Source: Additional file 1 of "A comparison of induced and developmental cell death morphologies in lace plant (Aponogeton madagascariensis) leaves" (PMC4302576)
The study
The authors film living lace plant leaf cells by light microscopy. Holes form in these leaves by developmental programmed cell death (PCD), starting at the centre of each areole (the area between veins). They compare this with death induced by heat, salt, acid or base.

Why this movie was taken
It is the developmental reference, with no stress treatment. It shows part of one areole in a window-stage leaf, in a single panel, by DIC (no fluorescent marker). Cells at the right are non-PCD (NPCD) cells, which do not die during hole formation; early (EPCD) and late (LPCD) stage cells are in the same field, presumably in that order towards the left. Pink-purple is anthocyanin, in vacuoles of the underlying mesophyll; green is chlorophyll. The caption says nuclei with nucleoli are visible in several cells. The movie covers 30 min, played about 30 times faster than real time. No clock or scale bar is visible in the frames supplied.

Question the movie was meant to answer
How do the contents of living cells look and behave at different positions along the gradient?

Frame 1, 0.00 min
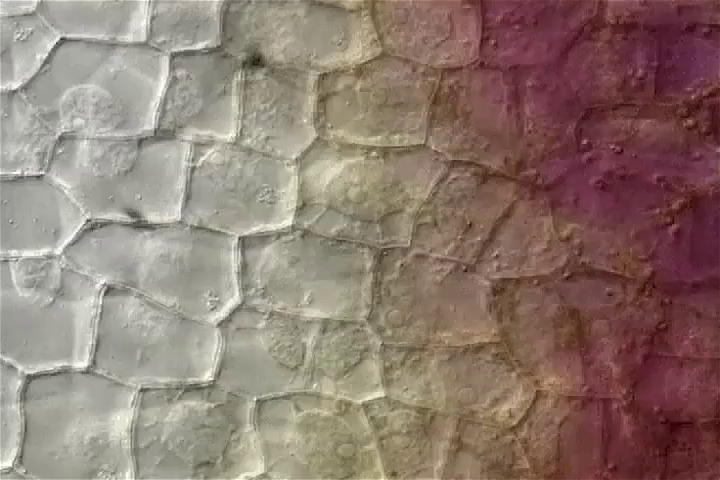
The lace plant leaf is making a hole by killing cells in a spatial order, so neighbouring cells show successive stages of one programme. Each epidermal cell is mostly a large vacuole, with a thin cytoplasmic layer and strands carrying organelles around a nucleus; the pigmented mesophyll lies beneath. In other lace plant work, dying cells lose anthocyanin, then chlorophyll, their strands and organelles are reorganised and digested, and finally the tonoplast ruptures, the plasma membrane pulls from the wall and the wall itself is degraded. With no stress applied, the movie asks how far cell contents remain organised and mobile along this gradient.

Now, the NPCD side still holds dense anthocyanin, the intermediate cells sit over tissue with little anthocyanin but some remaining chlorophyll, and the far side has lost nearly all pigment, supporting the presumed NPCD–EPCD–LPCD order. Several intermediate cells show rounded nuclei with nucleoli amid granular cytoplasm. The palest cells look emptier, with scattered particles and compact granule clusters, probably material being broken down in the vacuole. Yet their walls remain intact and I see no clear retraction of the protoplast, so most have probably not reached final collapse. Whether their cytoplasm still streams, one frame cannot tell.

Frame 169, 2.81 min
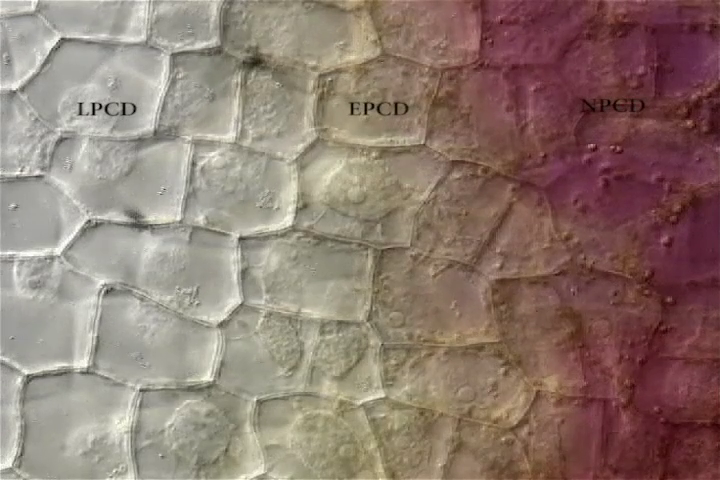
The tissue stays at the same point on the death gradient over these minutes, but the contents of its cells keep moving. The authors' labels now confirm the NPCD–EPCD–LPCD order. In pale cells toward the LPCD side, the granule clusters loosen, regroup and shift: one drifts away from a cell corner, while its neighbour's stays near a side wall but rearranges. This jostling without a steady course fits aggregates suspended in vacuolar fluid and stirred by Brownian motion, strengthening the idea that they are vacuolar debris. Transport by nearby cytoplasm remains possible.

Organelles also change position in several EPCD cells and along NPCD cell edges, probably carried by actin–myosin streaming, although the sampling is too sparse to trace individual paths. In one intermediate cell, a granule-lined strand changes shape, suggesting cytoplasm is still being remodelled. Most nuclei hold their places, walls and the pigment boundary do not shift, and no protoplast collapses, so final collapse has not begun in the visible cells.

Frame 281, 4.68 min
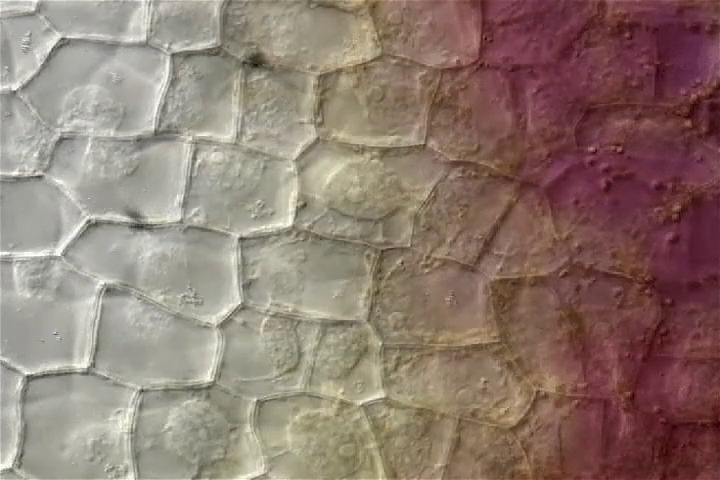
An intermediate cell extends a new cytoplasmic strand across its vacuole while the late-stage cells stay in a slow phase of dismantling. Farther down lie two neighbouring cells, each with a granular mass, probably a nucleus wrapped in organelles. In the cell on the LPCD side, a short stub at the base of the mass lengthens from about 3.6 min and reaches the side wall by 4.3, as the mass swings upright. Actin and myosin probably drive this, which needs a tonoplast that still encloses the vacuole.

In two pale cells, granule clusters change outline from one sample to the next, yet each stays near the same wall with little net travel. Such local jostling fits Brownian motion better than sustained streaming; the granules stay grouped, so they probably stick together or are held in a small pocket. A smaller particle group in a neighbouring cell disappears, most likely by leaving the focal plane rather than by digestion.

A rounded body becomes clearer near the upper wall of one pale cell, though a change of focus could explain it. Walls and the pigment boundary hold, so the death gradient advances more slowly than cell contents move.

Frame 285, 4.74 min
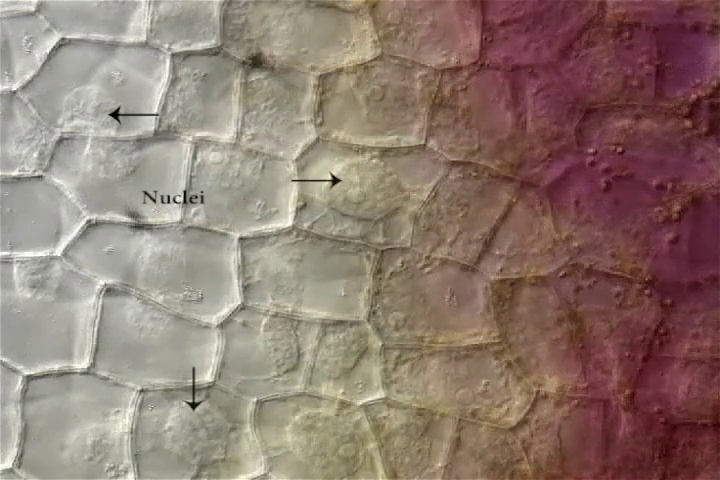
The dying cells still keep their nuclei even where pigment is nearly gone. The authors now mark three: one in a pale cell far toward the LPCD side, one in another pale cell, and one nearer the EPCD cells. Each arrow points to a large, granular, rounded mass that holds its place and outline, so nuclear dismantling is not visibly under way here. The coarse texture is probably partly organelles gathered around the nucleus, as reported for chloroplasts in other lace plant work; DIC alone does not separate these from chromatin.

Only a few seconds pass, and walls and the pigment gradient do not change. The granule clusters nonetheless rearrange: one in a small pale cell changes outline while staying near its upper wall, as Brownian jostling predicts. Loose particles vanish from one pale cell and others appear in its neighbour above; such rapid change supports movement through the focal plane over digestion.

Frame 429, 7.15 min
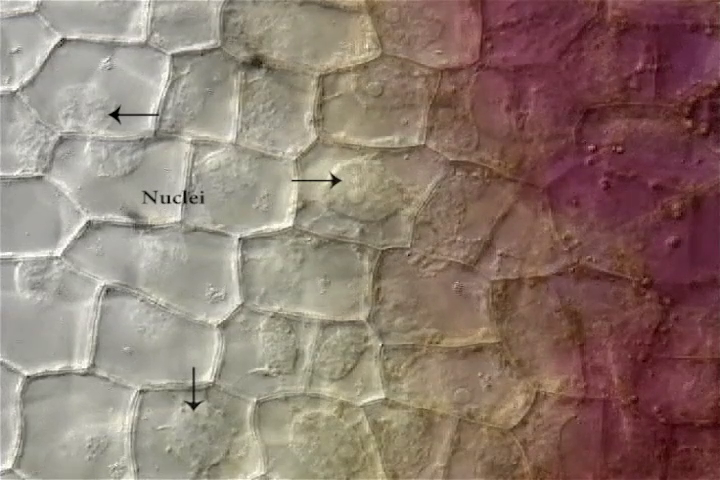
Debris is still mobile in the dying cells, and two clusters now travel as well as jostle. In the pale cell below and to the left of the nucleus marked nearest the EPCD cells, a small group fades at about 5.2 min, shows again near the side wall, then moves farther inside the cell over the last minute. If it is the same cluster, its fading and return support passage through the focal plane, not digestion. The clump in the next pale cell drifts back into the corner it had left, while the one beside the nucleus only changes outline. Brownian motion could explain all this, though slow cytoplasmic flow may have carried the travelling ones.

Some cells also keep cytoplasm strung across their vacuoles. Below the marked nucleus, the fine links to the lower wall become fainter but remain, and a strand grows clearer in the adjacent EPCD cell. The strand at the base of the paler of the two neighbouring granular masses persists and changes angle. The cell with the lowest marked nucleus, which has little pigment, shows a strand from nucleus to side wall by 6.7 min, so strand remodelling probably continues well into pigment loss. The marked nuclei, walls and pigment boundary hold, and no protoplast collapses.

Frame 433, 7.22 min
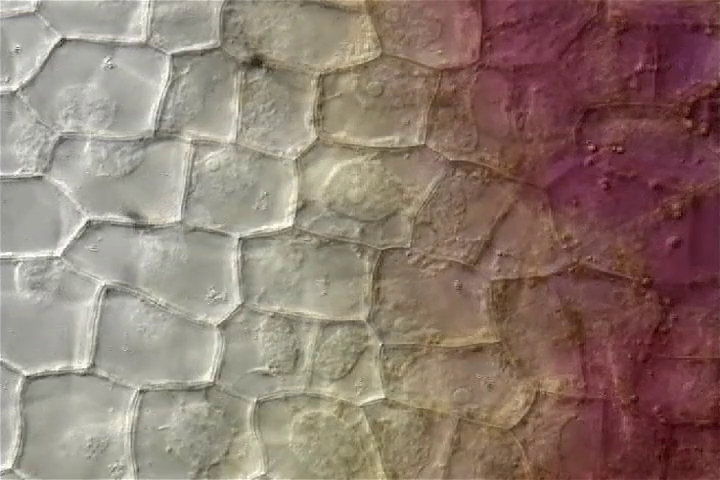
The dying cells remain in the same slow phase, with their vacuolar debris reshuffling within about four seconds while the larger cell structures stay fixed. In the pale cells, grains within the clusters change arrangement, yet each cluster keeps almost the same position beside its wall or corner. Brownian motion predicts this: small grains jiggle within seconds, whereas a loosely stuck aggregate diffuses far more slowly. The cluster in the pale cell next to the nucleus nearest the EPCD cells also shows little net travel, which gives no support for a steady current there, though four seconds is too short to exclude slow flow.

In an intermediate cell closer to the NPCD side, a compact particle group becomes less distinct, probably through tumbling or leaving focus. With the arrows gone, the three marked nuclei are still rounded, granular masses in the same places, and the protoplasts have not collapsed, so dismantling shows no visible advance.

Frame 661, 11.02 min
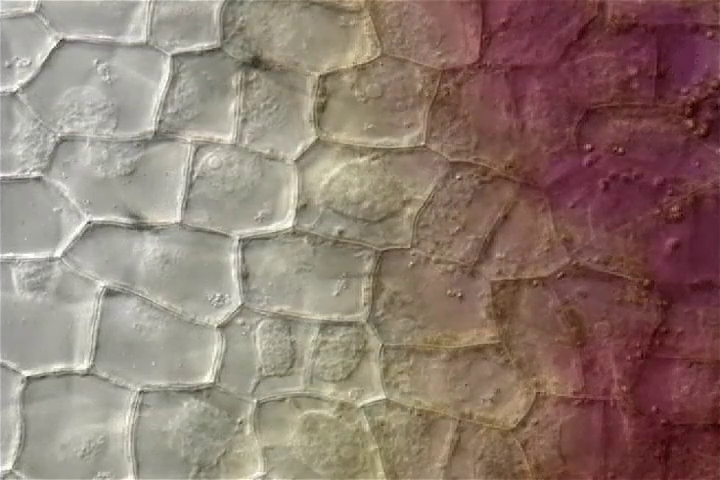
Several cells along the gradient rebuild their cytoplasm while vacuolar debris merely jostles. In the EPCD cell directly above the granular nucleus nearest the EPCD side, a strand beside a round body, probably the nucleolus, becomes distinct, reaches deep into the vacuole by about 9.8 min, then shortens within the next minute. Granules are left below it and later lie near the lower wall. In the cell with the paler of the two neighbouring granular masses, the strand to the side wall shrinks to a stub by about 8 min, and a new one reaches down toward the lower wall by 9. The cell with the lowest marked nucleus holds a strand from nucleus to side wall at 8.3–10 min. These are probably transvacuolar strands, extended and withdrawn by actin and myosin; such remodelling would need an intact tonoplast.

Beneath the nucleus nearest the EPCD side, a bright particle rises to the nuclear margin by 10 min and sinks again by 11, about one nucleolus width each way. Transport along a strand could do this, but so could jostling.

In the pale cells, clusters keep changing outline; the one left of this nucleus settles closer to the lower wall. Walls and the pigment boundary hold, and no protoplast collapses.

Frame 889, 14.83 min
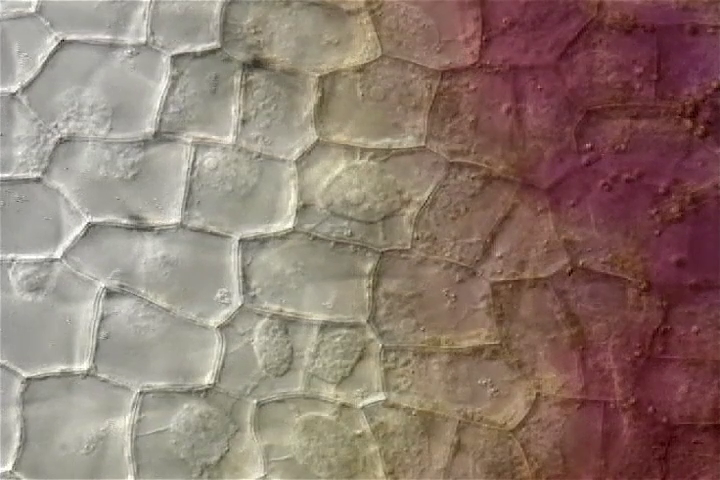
Cytoplasm around several nuclei is rearranging, so these cells apparently still run a working cytoskeleton. Around the nucleus nearest the EPCD cells, short strands stand out toward the upper wall from about 12.9 min. Below it, the link to the lower wall on the LPCD side persists throughout, while the link on the EPCD side, hardly visible at 11–13 min, returns by 13.8 and is distinct at 14.2–14.8. Since this cell already had such links at the start of the movie, it is renewing part of a standing set of strands. The bright particle beneath the nucleus rises to its margin at 11.7–12.3 min and lies near the lower wall by 13.8.

The cell with the lowest marked nucleus shows a thin strand spanning from nucleus to side wall at 12–14.8 min. The paler of the two neighbouring granular masses keeps a strand toward the lower wall, gains another beside its upper end, and changes from boxy to oval, possibly because strands or surrounding organelles shift. Actin and myosin probably drive this, though a small focus shift may contribute.

In the pale cell left of the first nucleus, the debris cluster has almost gone by 12.3 min; loss from focus is likelier than digestion. Walls and the pigment boundary hold, and no protoplast collapses.

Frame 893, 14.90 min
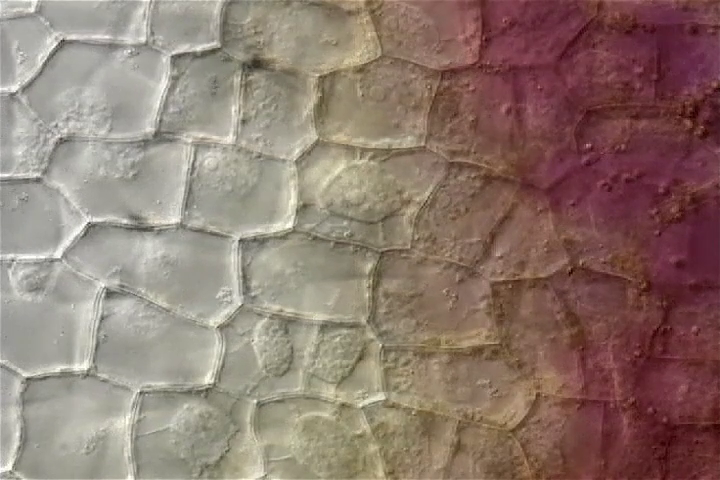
Over these four seconds only the loose material in the cells moves, so the state of dismantling does not change. In the far LPCD cell at the edge of view, scattered specks give way to a small compact group near the upper wall, and in a neighbouring pale cell the free particles above the lower wall regroup. The larger clump in the corner of the pale cell below barely shifts. This size dependence fits Brownian motion in vacuolar fluid, with the big clump slowed by its size or by sticking near the wall; specks crossing the focal plane could add to the apparent regrouping.

In an intermediate cell nearer the NPCD side, a particle group also changes arrangement without travelling, so jostling is not confined to the palest cells.

The granular nuclear masses hold their outlines, and one pale cell keeps a distinct round body, probably its nucleolus. The strands around the nucleus nearest the EPCD cells persist, which suggests they are real structures that remodel over minutes.

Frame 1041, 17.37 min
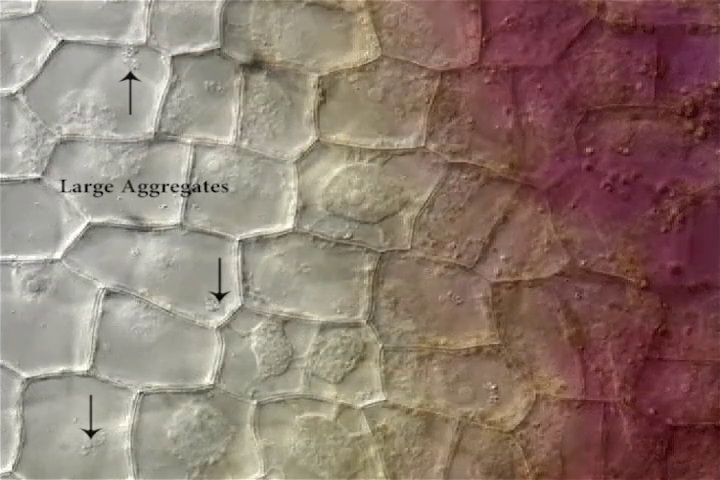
The late-stage cells hold loose material in clumps that persist. The authors now mark three as large aggregates, all in pale LPCD-side cells, and these are clusters described earlier as debris. Each remains near its place for about two minutes while its grains rearrange, so they are probably sticky or held close to a wall or the tonoplast. In other lace plant work, LPCD cells contain large vacuolar aggregates that stain with acridine orange, as acidic contents would (PMC6817616), and mitochondria gather in clumps that are not seen moving along strands (PMC3118178). Both fit debris on its way to degradation, but DIC cannot identify the contents here. Clumps alone do not mark a dying cell, because in the authors' control movie untreated NPCD cells also carry some, clearest late in the 6 h.

Unmarked clumps are freer. In the small pale cell beside the upper marked aggregate, one fades around 16 min and returns by 17 min with altered contrast, which fits bobbing through focus and argues against digestion. Another wanders in the open part of the cell holding the corner aggregate, consistent with Brownian motion in an intact vacuole.

The presumed nucleolus in a neighbouring cell blurs, probably from a focus change. Walls, the pigment boundary and protoplasts hold, so final collapse has still not begun here.

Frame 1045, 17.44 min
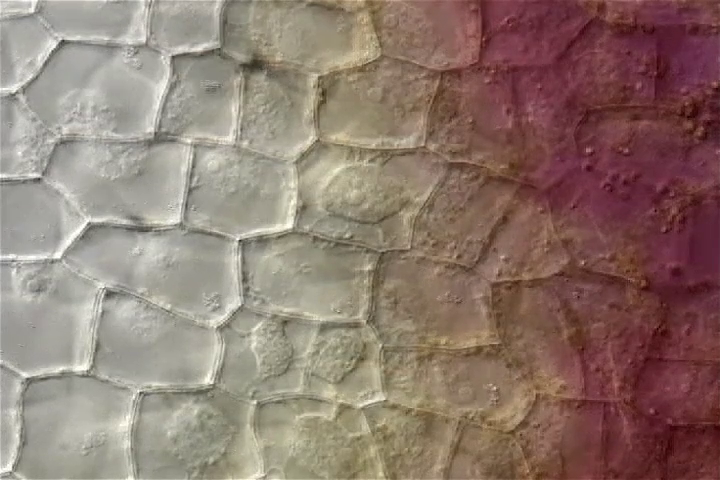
The late-stage cells keep their large aggregates intact while the grains inside them shuffle within about four seconds. With the arrows gone, the clump in the corner of the central pale cell is fully visible and has not moved, although its grains have changed arrangement. The lowest marked aggregate likewise stays in place, while a loose speck above it is lost, probably by leaving focus or joining the clump. This contrast between mobile grains and a nearly stationary clump again fits Brownian jostling of weakly stuck or confined debris, with no sign of directed flow.

Smaller particles regroup near the lower wall of the cell above, and the clump in the small pale cell beside the upper aggregate changes outline; its striped look is probably a video effect of movement, not structure. The granular nuclear masses, walls and pigment boundary do not change, so dismantling has not visibly advanced.

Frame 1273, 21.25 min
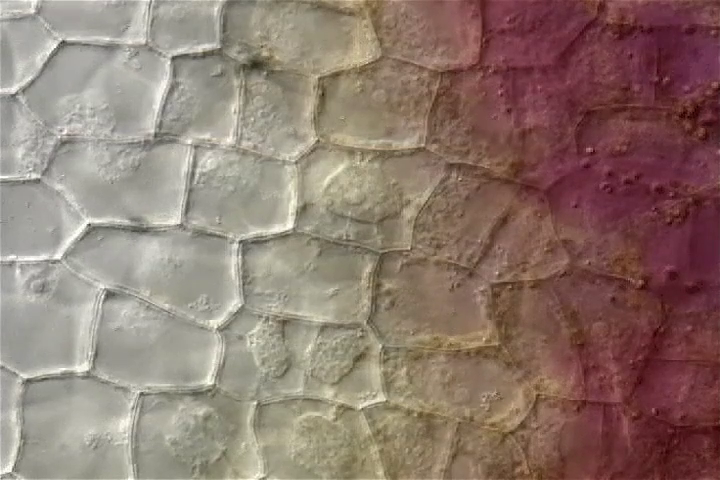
The cell with the nucleus nearest the EPCD side keeps several strands to its lower wall, so its tonoplast and cytoskeleton probably still work. By about 20.6 min three links are distinct beneath the nucleus. Over the next half minute the one on the LPCD side breaks up, while the middle and EPCD-side links remain at 21.2 min. The short strands above the nucleus persist, so change is local; actin and myosin probably reshape the lower strands while others help anchor the nucleus. The bright particle stays near the lower wall throughout, at the foot of the middle link once that is distinct.

In the cell with the lowest marked nucleus, the earlier strand to the side wall is replaced by shorter ones at other angles, so cytoplasm is remodelled there too. The paler of the two neighbouring granular masses becomes irregular in outline.

In the pale cell below the first nucleus, debris emerges near the side wall at 18.1 min and separate clumps later lie along the lower wall, without a consistent path. The corner aggregate next door flattens and drifts a short way out from its corner, as a slowly diffusing, loosely confined clump would. In the pale cell left of the nucleus, a particle group surfaces by 19.2 min and is fainter at 21.2, supporting passage through focus. Walls and the pigment boundary hold, and no protoplast collapses.

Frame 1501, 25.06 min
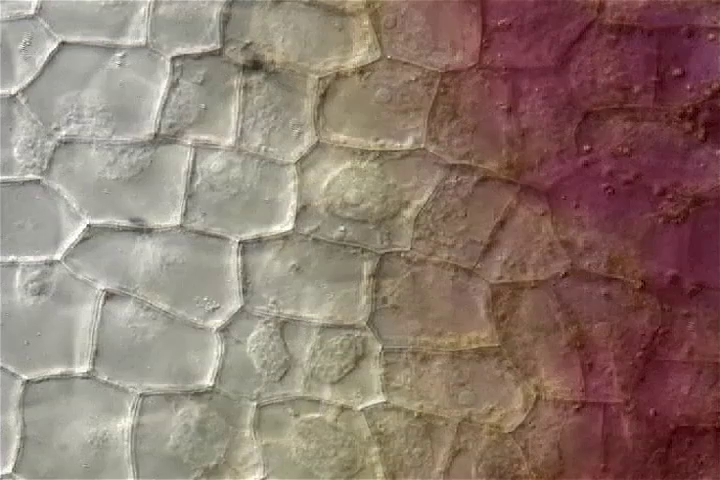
The cell with the nucleus nearest the EPCD side still has cytoplasm crossing its vacuole. The authors now label strands TVS, presumably transvacuolar strands, which supports my earlier reading. Their arrows mark sites below and beside this nucleus and a third near the lower wall of the cell holding the paler of the two neighbouring granular masses; a straight wall separates these two cells.

Beneath the nucleus, strands reach the lower wall throughout. At about 24.9 min the EPCD-side link changes within some 20 seconds from one thin line to a thicker, granular, looped form, while a link on the LPCD side is clear at 25.1, so strands are reshaped, not lost. The bright particle, which had lain near the lower wall, rises along the middle strand at 21.5–21.9 min by roughly half a nucleolus width, then pauses there. Actin-based transport could explain this rise and stop, though it is short enough for chance movement.

In the pale cell below, debris gathers near the lower wall around 23–24 min and then disperses or leaves focus, while the neighbour's aggregate wanders only near its corner.

In the LPCD cell at the edge of view, granules that were loosely spread take on a rounded edge from about 24 min. Organelles may be gathering around the nucleus, though a local focus change is possible. No protoplast collapses.

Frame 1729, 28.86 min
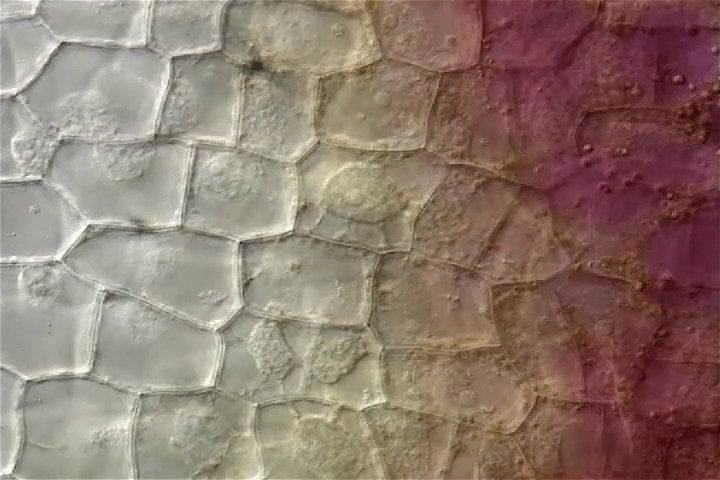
Strands are still being renewed in more than one cell as the half hour nears its end. Beneath the nucleus nearest the EPCD side, the looped link becomes a single line again by about 27.2 min and, with another link on the LPCD side, still reaches the lower wall at 28.9. The bright particle stays beneath the nucleus until about 27.2 min and is gone by 27.7, leaving an oblong granule below it; its loss is probably a move out of focus. In the cell with the paler of the two neighbouring granular masses, a new short stalk joins the base of the mass to the lower wall by about 25.8 min and is still there at 28.9. Actin-dependent extension of strands across an intact vacuole would explain this, and strands may help tether the nucleus. A strand also shows between the upper wall and the granular mass in a cell lower down.

In the LPCD cell at the edge of view, the granular mass becomes more sharply rounded. The wall beside it does not sharpen to match, so a general refocus does not explain the change. Organelles may be packing around a nucleus, or the mass may be moving into focus.

In pale cells, the corner aggregate keeps to its corner while loose debris regroups. Walls and the pigment boundary persist, and no protoplast collapses: dismantling here outlasts the half hour.

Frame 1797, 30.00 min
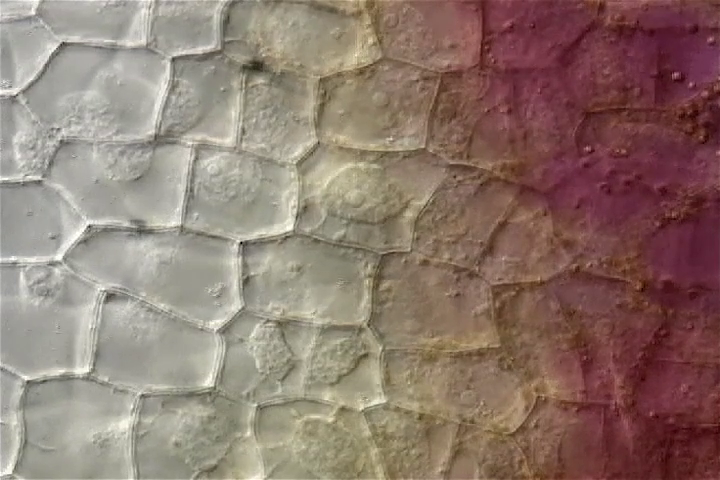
The cell with the nucleus nearest the EPCD side is still reshaping its transvacuolar strands as the movie ends. Beneath the nucleus, the link on the EPCD side, clear at 28.9 min, fades by about 29.5. The curved strand on the LPCD side, already present, stays distinct, and a middle link to the oblong granule near the lower wall sharpens. Actin-dependent sliding and fusion of strands would explain this, and would require an intact tonoplast, though focus can alter how clear a strand looks. The stalk beneath the paler of the two neighbouring granular masses also persists.

A round body, probably the nucleolus, is visible inside the granular mass of the first cell, as it has been since the start, supporting its identity as a nucleus with organelles gathered around it. The presumed nucleolus in the pale neighbour is sharp, so its blurring near 17 min was probably focus, not breakdown. In the EPCD cell above, a particle makes short shifts without a steady course.

The aggregate stays near its corner while its grains rearrange. Protoplasts remain uncollapsed and pigment does not retreat: over this half hour, cells well into pigment loss keep nuclei and mobile contents, and several still remodel their cytoplasm.

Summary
Lace plant leaves make holes by killing cells in a spatial order, so the NPCD–EPCD–LPCD gradient across this areole displays successive stages of one programme. Pigment falls along it: anthocyanin is dense beneath NPCD cells, sparse beneath EPCD cells where chlorophyll remains, and nearly gone on the LPCD side. Over 30 min this boundary held, and no visible protoplast collapsed.

Loose clumps moved fastest. They rearranged within 3–4 seconds, while nuclei and walls barely changed in that time. The corner aggregate's typical displacement grew roughly with the square root of time up to about 4 min, then levelled off, and it wandered over about a fifth of its cell's length. That is what Brownian motion inside a limited space predicts. Similar jostling groups occur in cells toward the NPCD side.

Transvacuolar strands were present from the start and were reshaped over tens of seconds to minutes in at least four cells. Under the nucleus nearest the EPCD side, one link faded at 11–13 min, returned by 13.8, became looped at 25.1, was single again by 27 and faded by 29.5, while other links persisted. Actin and myosin probably drive this, across an intact tonoplast. Granular nuclear masses persisted throughout, though some changed outline.

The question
The movie answers it partly. LPCD-side cells have clear, pigment-poor vacuoles, persistent nuclei and jostling aggregates (7.15, 17.4 and 30.00 min). Cells towards EPCD have denser granular cytoplasm, nuclei with nucleoli and strands that extend, retract and re-form (3.6–4.3, 8–9, 9.8, 25.8 min). A cell with little pigment, holding the lowest marked nucleus, also keeps strands (6.7–14.8 min). Other lace plant work reports more strands in EPCD cells and a dramatic decrease in LPCD cells, with mitochondrial movement ceasing there (PMC3118178); this field fits strands outlasting most pigment. NPCD cells are the weakest part of the comparison, because pigmented mesophyll and focus changes hide their cytoplasm. I could not follow steady streaming in any cell. The movie shows positions along the gradient, not one cell passing through all stages; tonoplast rupture and final collapse are not seen. Aggregates alone are not a sign of death: the untreated NPCD control also carries clumps, clearest late in its 6 h.

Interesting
First, several nuclei sit inside coarse granular masses. One, toward the LPCD side, changes from tilted to upright (4.7 min), boxy (7–11), oval (14.8) and irregular (21.25–30.00), with strands attached that also shift. In the LPCD cell at the edge of view, granules gain a sharp rounded outline from about 24 min. Mitochondria and chloroplasts are known to gather round nuclei by moving on strands (PMC3118178). I am fairly sure of the masses, unsure of their contents. DNA staining with chlorophyll autofluorescence and a mitochondrial dye would test this.

Second, the corner aggregate never leaves its region in 30 min. It may be tethered, or trapped in a pocket of tonoplast or cytoplasm. Confinement is fairly clear; the cause is not. Fast tracking would refine it, and a tonoplast marker would show which compartment holds it.

Third, a bright particle under the nucleus nearest the EPCD side moves repeatedly between the nuclear margin and the lower wall (near the nucleus at 10 and 12 min, near the wall at 14–21, raised again at 22–27), about one nucleolus width each way. It may be carried on strands, or drift. In fixed lace plant leaves, actin is thickly bundled in EPCD cells and broken down in LPCD cells (PMC3590192), so time-lapse z-stacks with an actin marker, with and without latrunculin B, would test whether strands and particle depend on it.

